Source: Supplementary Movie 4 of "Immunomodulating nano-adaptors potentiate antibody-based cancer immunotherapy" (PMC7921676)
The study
The authors attach antibodies to polystyrene nanoparticles (about 120 nm before coating) through an anti-Fc antibody on the particle surface. A particle carrying two antibodies, one against immune cells and one against tumour cells, is called an imNA. They test what such particles do to immune cells and tumour cells, in culture and in mice.

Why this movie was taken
It is one of four movies of the same co-culture under different treatments (IgG control, free antibodies, two single-antibody particles mixed, imNA); this is the imNA one, with anti-PD1 and anti-PDL1 on the same particle (10 µg/mL antibody). Mouse B16-F10 melanoma cells express mCherry (red). Stimulated mouse CD8+ T cells, not selected for a tumour antigen, are labelled with CellTrace Blue (blue) and were added at 10 per tumour cell. Annexin V-FITC in the medium (green) marks apoptotic cells. Single panel, high-content imaging at 37 °C. Methods give one image every 45 min for 48 h, but no clock is printed, many frames are repeats, and the exact span of this file is unsure. No scale given.

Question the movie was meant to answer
In the presence of this particle, how do the T cells and tumour cells behave over time, and does the Annexin V signal change, when, and in which cells?

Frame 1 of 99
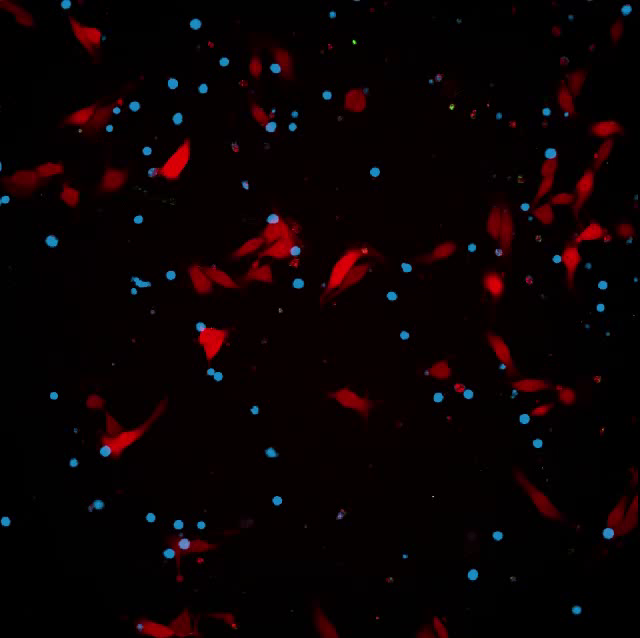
The tumour cells are B16-F10 melanoma cells, healthy and adherent at this point: mCherry fills spindle-shaped and triangular bodies with drawn-out processes, as expected of cells gripping the substrate, and only a few are rounded. Around them lie the stimulated CD8+ T cells, small, round and mostly single. Activated CD8+ T cells generally kill by forming a tight contact and releasing perforin and granzymes, which drives the target into apoptosis. PD-L1 on a tumour cell restrains this by engaging PD-1 on the T cell. The particle should block both proteins and, because it carries both antibodies, could also tether the two cells together. Since these T cells were not selected for a melanoma antigen, the test is whether such bridging makes contact more frequent or lasting, and whether death follows.

That has barely begun. Most T cells sit apart, while a minority touch or overlie tumour cells; one still frame cannot separate binding from chance settling. T cells look only about as numerous as tumour cells, well short of the nominal ten to one, so many are probably out of focus or elsewhere. Annexin V, which binds phosphatidylserine exposed during apoptosis, marks only a few specks, probably debris, and no intact tumour cell, giving a low starting baseline.

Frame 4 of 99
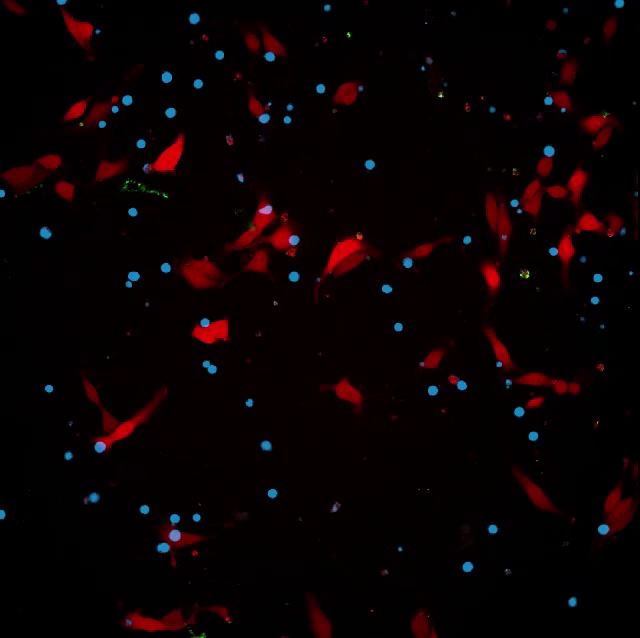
The tumour cells remain alive and mobile over this single real time step (the first three frames repeat one image). Several remodel their shape: a rounded cell to the lower left has probably spread into a spindle, and the central group rearranges while keeping its mCherry, so their cytoskeletons and membranes still work.

The T cells hardly move once the shared shift of the whole field is discounted. Distinct images are on average about 70 minutes apart if the file spans the 48 h, time in which activated T cells on integrin ligands such as ICAM-1 usually crawl many cell lengths, but here even isolated ones stay put. The wells are described as ultra-low-attachment, so the T cells probably have little to pull on. Contacts that persist, such as the T cell on the bright, reshaping tumour cell, therefore cannot yet be credited to tethering by the particle. One T cell overlying the central group does elongate, possibly engaging its neighbour.

Annexin V rises locally, most clearly as a beaded trail where only faint specks lay before and no mCherry-filled body is present. This is probably membrane left by a moving or already dead cell; intact tumour cells remain largely unlabelled, so there is no clear T-cell killing yet.

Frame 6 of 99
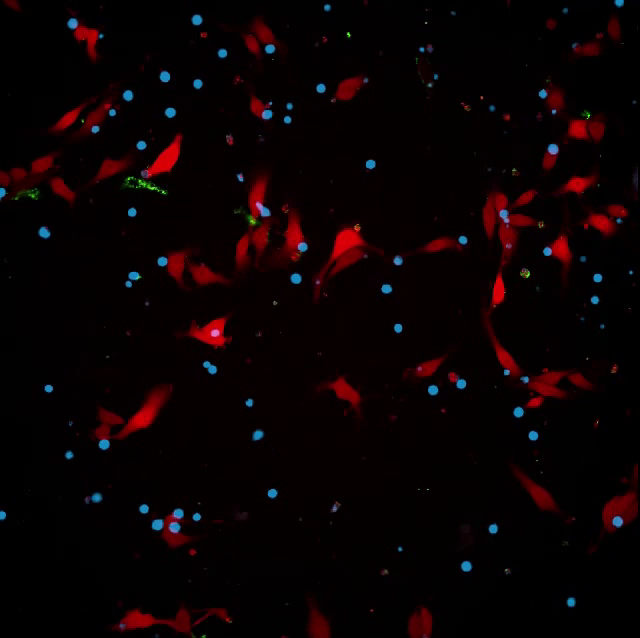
The tumour cells still crawl, spread and probably divide, so the T cells are not yet holding them in check. Two small rounded neighbours at the end of a chain of melanoma cells have opened into spindles, as daughters do when they respread after mitosis.

T cell behaviour now hints at real attachment. Isolated T cells mostly stay put, whereas several touching tumour cells shift with them: at the upper left, one follows the end of a shortening tumour cell, and another moves onto the body of the bright, reshaping cell. The tumour cells are probably towing them, though active crawling would look similar. Particle bridging could provide the grip, but so could ordinary adhesion, and this movie alone cannot separate them.

Annexin V strengthens in the existing trail, in a second streak at the left edge and in a patch beside the central group. These lie largely outside mCherry-filled bodies, suggesting shed membrane or remnants of cells that have lost their mCherry. Adjacent tumour cells keep theirs, so T-cell killing remains unproven.

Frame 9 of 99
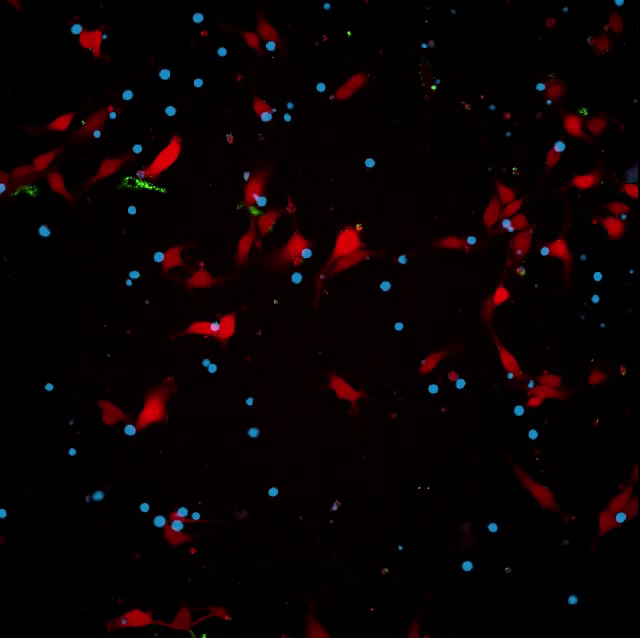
The melanoma cells keep crawling and reshaping, and the T cells touching them increasingly travel with them. The clearest case is at the lower left: a large tumour cell pulls in its tail, and the T cell at that tail shifts by about three of its own diameters, ending at the tip of the shortened process. Isolated T cells barely move, so a mechanical attachment is the simplest reading and strengthens the earlier towing idea. The particle is not needed for this: in the sister co-culture given only control IgG, T cells touching tumour cells also travel with them while isolated ones stay put. Ordinary adhesion, for example through integrins, is therefore enough, and any added grip from the particle is not visible here.

Attachment is not yet lethal. The bright cell stretches beneath its T cell, which now lies over a narrow waist, yet its mCherry stays and no Annexin V appears on it. One spindle cell in the right-hand chain has become compact, possibly rounding for division or simply contracting.

Annexin V has not spread to intact tumour cells. The earlier trails are little changed, while the patch beside the central group is more compact, consistent with membrane remnants being gathered or pulled by neighbours.

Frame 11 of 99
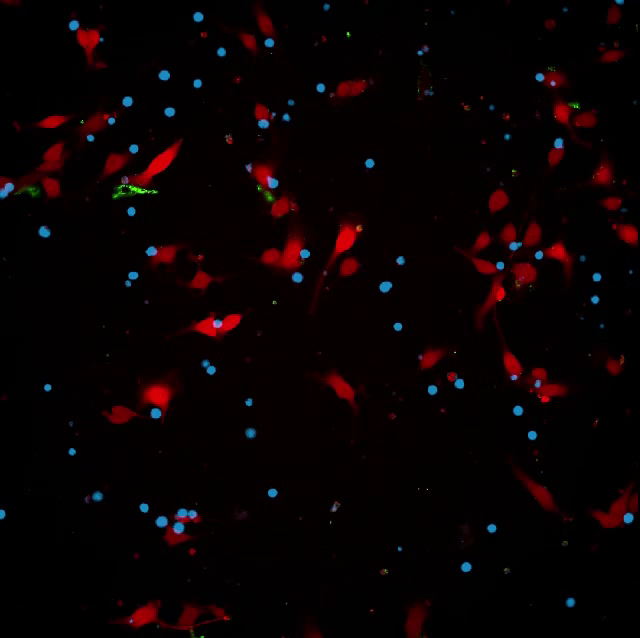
The melanoma cells are still actively remodelling, and their T-cell partners keep moving with them. At the lower left, the large tumour cell gathers into a compact body and its T cell shifts nearly three diameters, staying beside it. In the right-hand cluster, a spindle cell moves inward with a T cell at its tip making almost the same displacement. Isolated T cells hardly move, so these look like durable attachments, though their molecular basis is still unknown.

The tightly packed right-hand cells have spread apart into rounder, separate bodies, and a few central cells have also retracted. Shortening could reflect migration, preparation for division or early stress; retained mCherry and no new Annexin V on these bodies argue against established death. The "narrow waist" noted earlier now looks more like the boundary between two cells, with the T cell at their junction.

The central Annexin V patch shifts alongside its neighbouring tumour cell and T cell, supporting membrane remnants stuck to living cells rather than fresh killing.

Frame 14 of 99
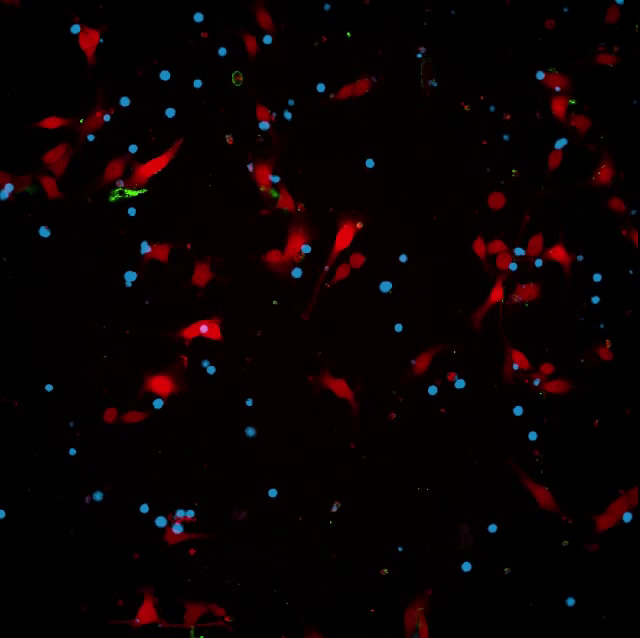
Some melanoma cells are probably dividing while the first cell-shaped Annexin V outlines appear, so division and isolated death now overlap. Beside the long bright cell, a compact tumour cell is replaced by two close bodies, probably daughters. The lobed cell at lower left also shows as two bodies with a gap between them, which could be daughters or two thick ends of one stretched cell. In the right-hand cluster another becomes smoothly circular, as in mitotic rounding. This favours division over early stress for at least some of the compact cells noted before.

Annexin V newly rings a small, mCherry-poor body near the top, as expected when phosphatidylserine is exposed around a dying cell or large fragment. No T cell touches it, so T-cell killing cannot be assigned. A second dim body, with T-cell-like bodies alongside, is more clearly outlined, whereas the older trails shorten or fade.

The T cell beneath the large lower-left tumour cell again moves with it. The bright "two-cell" body contracts into one outline under its T cell, leaving its cell number uncertain, but it stays Annexin V-negative.

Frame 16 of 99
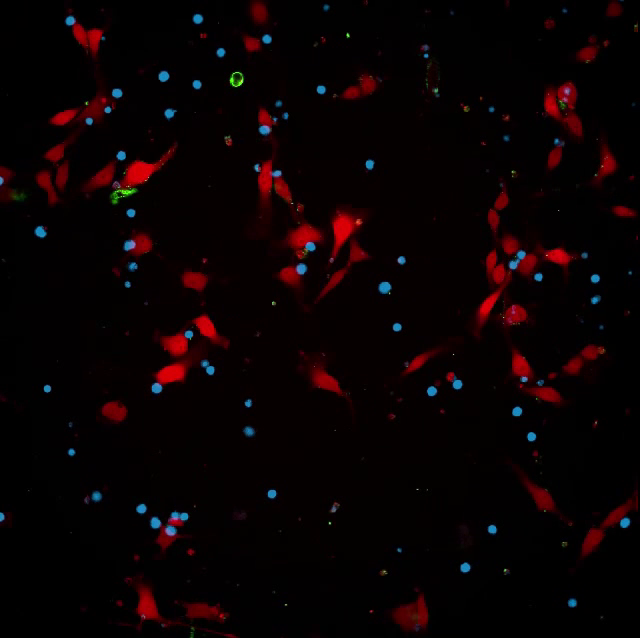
The melanoma cells are still dividing and respreading, while one apoptotic body progresses separately. The smoothly round cell above the right-hand cluster has been replaced by two close, smaller bodies, which supports the earlier reading of mitosis. The compact pair beside the long bright cell has drawn out into spindle and angular shapes, as daughters do when they readhere.

The bright cell carrying a T cell now appears as two mCherry-filled bodies with the T cell between them, either by division or by separation of two overlapping cells; contact has not stopped either process. The T cell below them again follows its tumour cell.

The body near the top now has a brighter, complete Annexin V ring and little mCherry inside, consistent with more phosphatidylserine exposure and loss of cytoplasm. It still has no T-cell partner. The central Annexin V patch fades, favouring transient debris. The lower-left pair merges back into one body, which favours a single stretched cell or daughters that did not part.

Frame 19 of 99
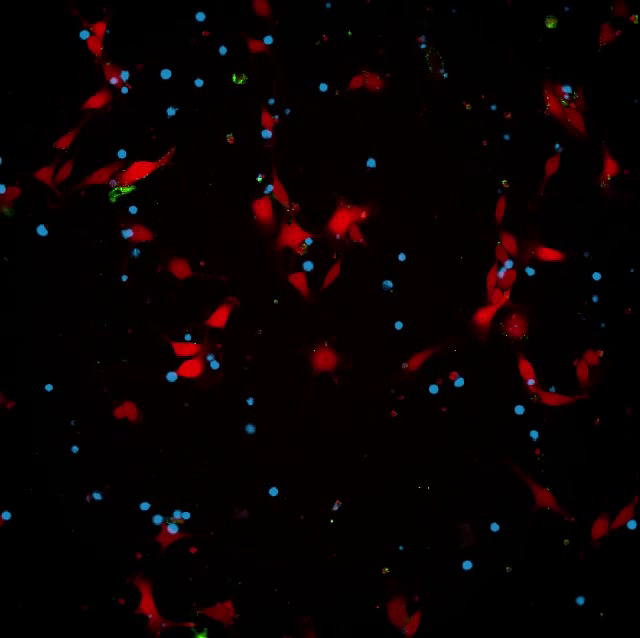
The melanoma cells keep rounding and separating, while Annexin V-positive remnants now appear in T-cell contact areas as well. An isolated spindle cell below the central group withdraws its processes and becomes round with a dimmer centre, either entering mitosis or simply retracting; it has no adjacent T cell and no Annexin V shell. At the bottom, one broad body becomes two, by division or by separation of overlapped cells.

Within the T-cell cluster at lower left, a small mCherry-filled piece gives way to a weak Annexin V patch, while the larger tumour cell below survives. In the upper-right group, the tumour cell under a T cell loses its clear outline amid Annexin V specks. These are the first candidates for contact-linked killing, but hidden overlap or earlier debris could explain both.

The ringed body near the top collapses into a granular remnant, and another Annexin V-positive body appears at the upper right without a T-cell partner. A small CellTrace-labelled body above the central group also gains Annexin V, so some T cells may be dying. Elsewhere, T cells still follow living tumour cells.

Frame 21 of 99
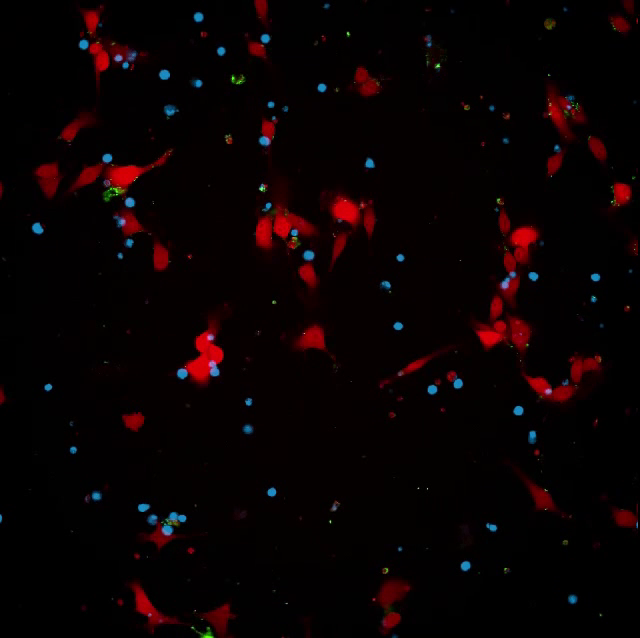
The melanoma cells remain motile and adhesive, and T-cell contact is still not stopping them. The isolated cell that had rounded below the central group has respread as one angular body with a trailing process, without giving two daughters, so it more likely retracted and recovered.

To its left, three tumour cells draw together into a compact, rounded cluster. One T cell has moved inward by more than a diameter to sit on it and others stay at its edge, so contraction may be concentrating T-cell contacts. Bright mCherry without surface Annexin V argues that these tumour cells remain intact.

The candidates for contact-linked killing have not advanced clearly. The tumour cell under the lower-left T-cell cluster spreads into a star shape beside the persistent Annexin V patch. In the upper-right group, Annexin V specks remain around the T cell, but one tumour cell has apparently moved away intact. New weak Annexin V between the two bottom tumour cells, with no T cell evident there, could be early damage or trapped debris.

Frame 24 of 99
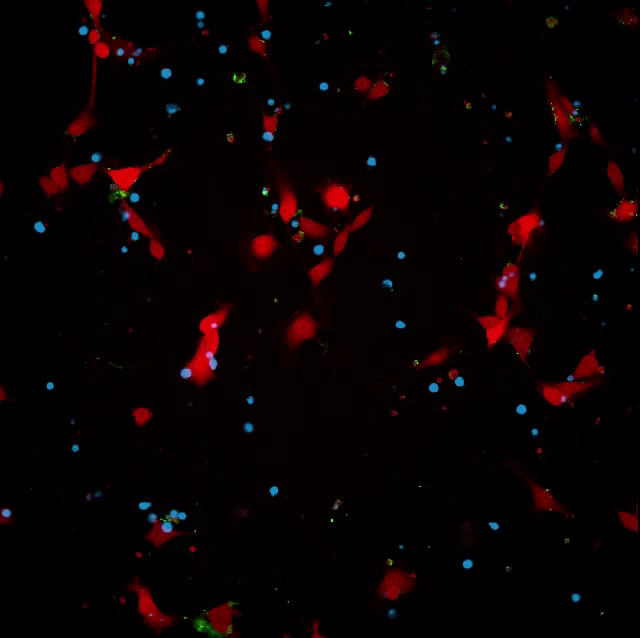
The melanoma cells keep adhesion and motility, but Annexin V now accumulates against some cells that still contain mCherry. At the bottom edge, a tumour cell has become more compact beside an enlarged Annexin V patch, with further label along its margins. Phosphatidylserine exposure can precede cytoplasmic loss, so this may be early apoptosis, though sticky remnants remain possible. No T cell is evident there. At the far upper right, another tumour cell carries Annexin V specks and looks dimmer, but it is sliding out of the field, so its state cannot be judged.

T-cell contact still does not predict death. The compact three-cell cluster stretches out again, and its overlying T cells move with it, without surface Annexin V. This weakens the idea that its contraction was a response to attack.

In the bottom-centre pair, the weak Annexin V disappears as the bodies become one outline and a T cell moves close, favouring trapped debris over early damage. The isolated spindle cell beside the right-hand chain shortens, leaving an Annexin V-positive speck at its trailing tip.

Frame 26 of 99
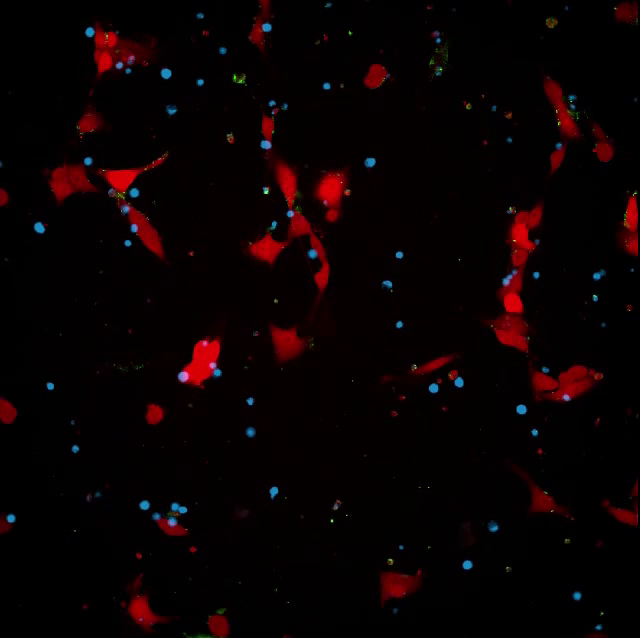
The melanoma cells remain viable and contractile, and most of the suspected early deaths do not progress. In the central group, a rounded cell spreads into an angular one while its neighbours draw into a continuous chain, and the cells along the right-hand chain pack closer together. A small round mCherry-filled body now sits below the bright round central cell; it could be a daughter, a large bleb or a neighbour previously hidden.

T-cell contact persists without killing. The three-cell cluster compacts again with its T cells still on it and no surface Annexin V, so it shortens and extends repeatedly. Beneath the lower-left T cells, the star-shaped tumour cell pulls in its processes as the Annexin V patch weakens.

The far upper-right cell, now half out of view, still holds even mCherry with few specks, so nothing there points to death. At the bottom edge, the tumour cell is smaller and rounder but keeps its mCherry, while much of the Annexin V patch has left view. Annexin V specks appear between the contracting upper-left cells, too sparse to establish death.

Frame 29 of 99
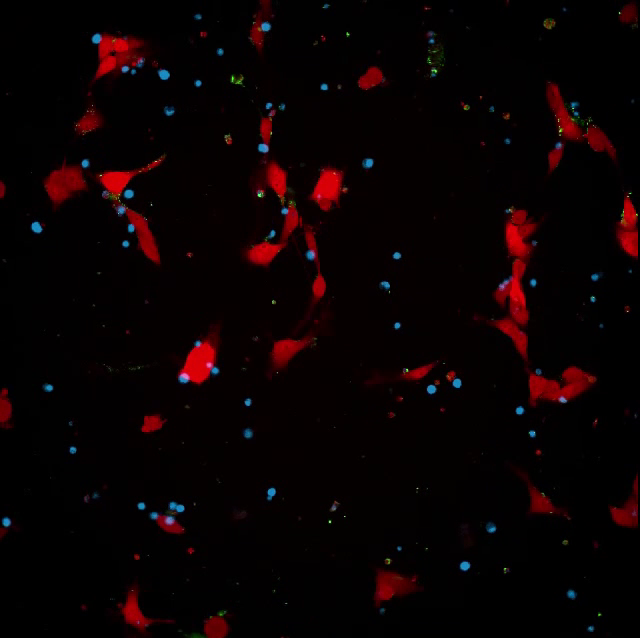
The melanoma cells keep remodelling their adhesions, and T-cell contact still coexists with tumour-cell survival. In the right-hand chain, the bright compact cell stretches into a spindle, exposing a dimmer tumour cell that stays under its small group of T cells, while the cell below extends a process. At the upper right, a rounded cell spreads and reaches toward the T-cell and Annexin V-speckled group, keeping its mCherry. The central chain pulls apart, leaving thin strands that are probably retraction fibres or membrane tethers.

The small body below the bright central cell is now continuous with it, making a retracted bleb or overlapping cell likelier than a separated daughter. T cells remain around the three-cell cluster as it contracts into an oval, and another moves inward with the contracting upper-left group, fitting attachment.

Annexin V specks become clearer on a tumour cell below that group and at the central junction, but these cells retain mCherry. Their signal could be adherent debris or local phosphatidylserine exposure, so it is not yet evidence of death.

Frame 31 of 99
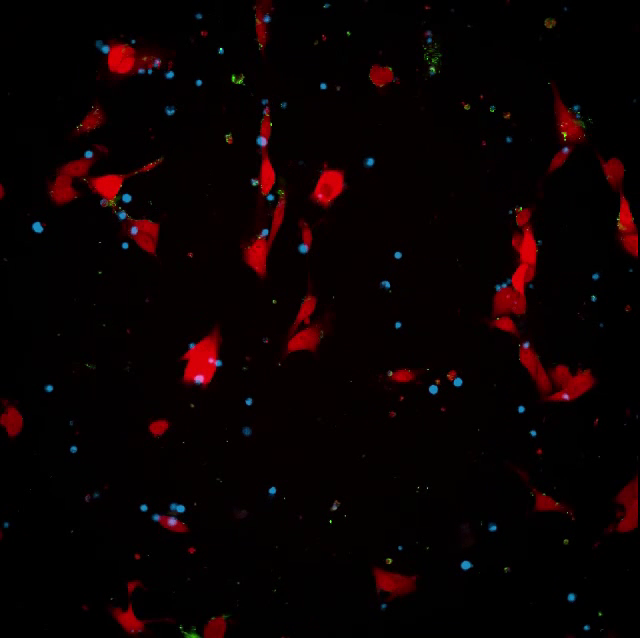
The melanoma cells keep migrating and remodelling, and this moves their attached T cells and surface debris without stopping them. In the lower right-hand chain, a tumour cell extends upward and a T cell moves about two to three diameters to sit at its new tip, while the nearest isolated T cell barely shifts; towing or active crawling along the process would both fit. Above it, the dim tumour cell beside the small T-cell group broadens and keeps its mCherry, so prolonged contact has not killed it.

The bright central cell now has one smooth outline, but a round, dimmer disc about as wide as the former side body shows inside it. That body may therefore lie over the bright cell or have been enclosed by it; a retracted bleb with the nucleus showing would look similar. At left, a broad cell resolves into two joined lobes, from division or overlapping neighbours separating.

Annexin V specks intensify on the upper-right tumour cell beside T cells, yet its mCherry persists and its former neighbour moves away intact. Near the centre, an Annexin V-positive particle shifts with a retracting spindle cell, favouring adherent debris there.

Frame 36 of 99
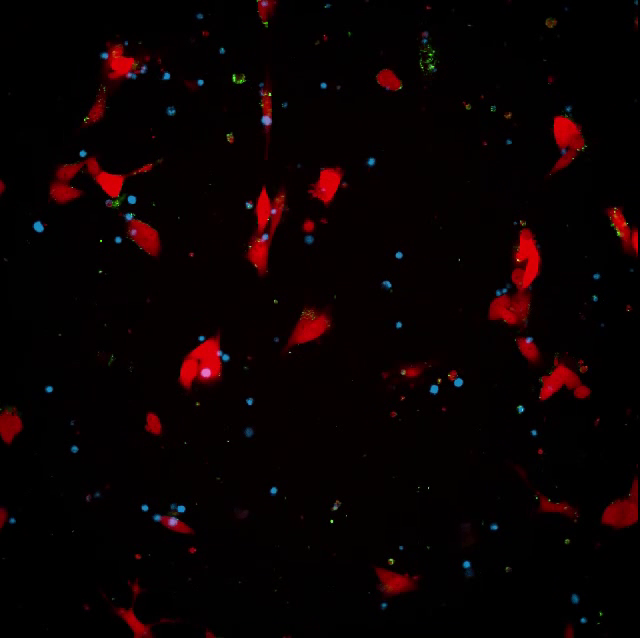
Some melanoma cells now shrink, giving the strongest candidates for death so far, although most still remodel and survive. The population has not expanded: mCherry covers about the same area as at the start, whereas in the sister co-cultures with IgG or free antibodies it has grown by more than half by the same stage. Below the bright central cell, a small spindle with a T cell at its base rounds into a compact ball with tiny fragments nearby, and the T cell stays beside it. Contact-linked killing is possible, but it shows no clear Annexin V, so retraction with shed cytoplasm also fits. Farther down, an isolated tumour cell becomes thin and ragged, by retraction or early damage; T cells lie near it but not clearly on it.

Below the central chain, Annexin V specks appear on the upper of two neighbouring cells before the two become one outline, without an evident T cell. At upper right, the speckled tumour cell becomes smoother, brighter and nearly speck-free beside its T cells, supporting adherent debris there. The bright three-cell cluster partly separates while carrying its T cells. One isolated T cell below the right-hand chain appears to gain Annexin V, suggesting T-cell death too.

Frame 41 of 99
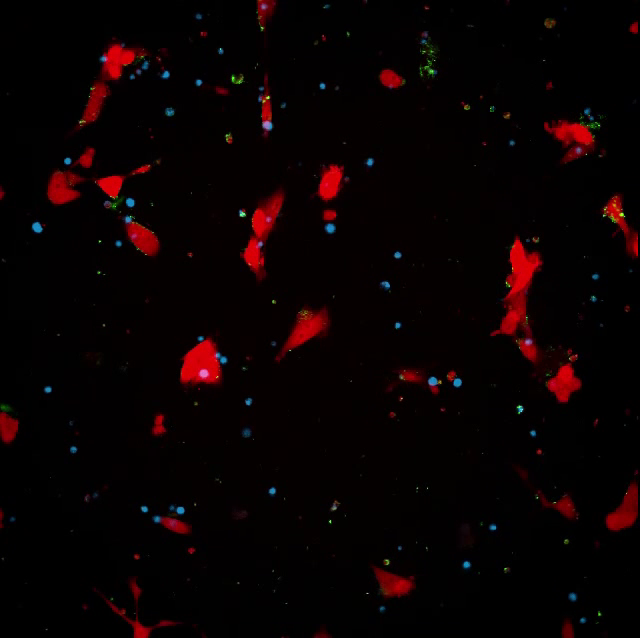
Annexin V now builds at one contact between a tumour cell and T cells, while most melanoma cells still contract and respread. At upper right, the tumour cell rounds, then becomes flattened and ragged, and an Annexin V patch grows at its margin beside the T cells. This fits contact-linked injury with phosphatidylserine-bearing membrane being shed, and weakens my earlier confidence in adherent debris alone; strong mCherry means death is not established.

Below the bright central cell, the compact ball and its T cell shift together by about two and a half T-cell diameters, evidence that they are physically joined. The ball stays Annexin V-negative. At the bottom of the right-hand chain, the several overlapping cells seen earlier contract into one four-lobed clump amid scattered fragments; the lobes may be blebs or the rounding cells themselves. Their dim neighbours narrow and draw together. The far-right cell carries more Annexin V specks without an evident T cell, yet extends.

The small CellTrace-labelled body beside the central chain keeps the Annexin V it gained earlier, so it is probably a T cell that died long before.

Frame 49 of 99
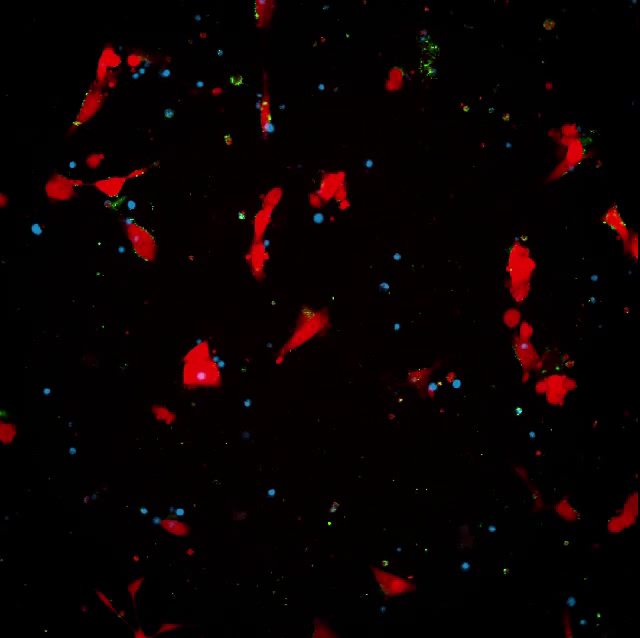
Many melanoma cells have now become rounded and lobed, suggesting contractile blebbing, in which actomyosin pressure pushes membrane outward where it detaches from the cortex. This could be early apoptosis, but migrating or dividing cells bleb too; in the clumps, some lobes are probably whole cells rounding up. The right-hand chain loosens and then breaks, leaving an irregular upper mass, a smooth separate ball and a lower cell still carrying its T cell. The neighbouring four-lobed clump keeps changing its lobes without an evident T cell on it, so direct contact is not required for this shape. Their strong mCherry and lack of a surface-wide Annexin V rise argue against membrane rupture.

The compact ball moves up against the bright central cell, which becomes lobed, and its T cell follows, strengthening the case for attachment. At the upper right, the contacted cell rounds and becomes lobed, but its marginal Annexin V patch does not spread. The thin, ragged cell extends a process and one of the nearby T cells now touches its edge, so it is still alive. At the bottom left, the star-shaped cell's arms thin and separate, probably through retraction or fragmentation.

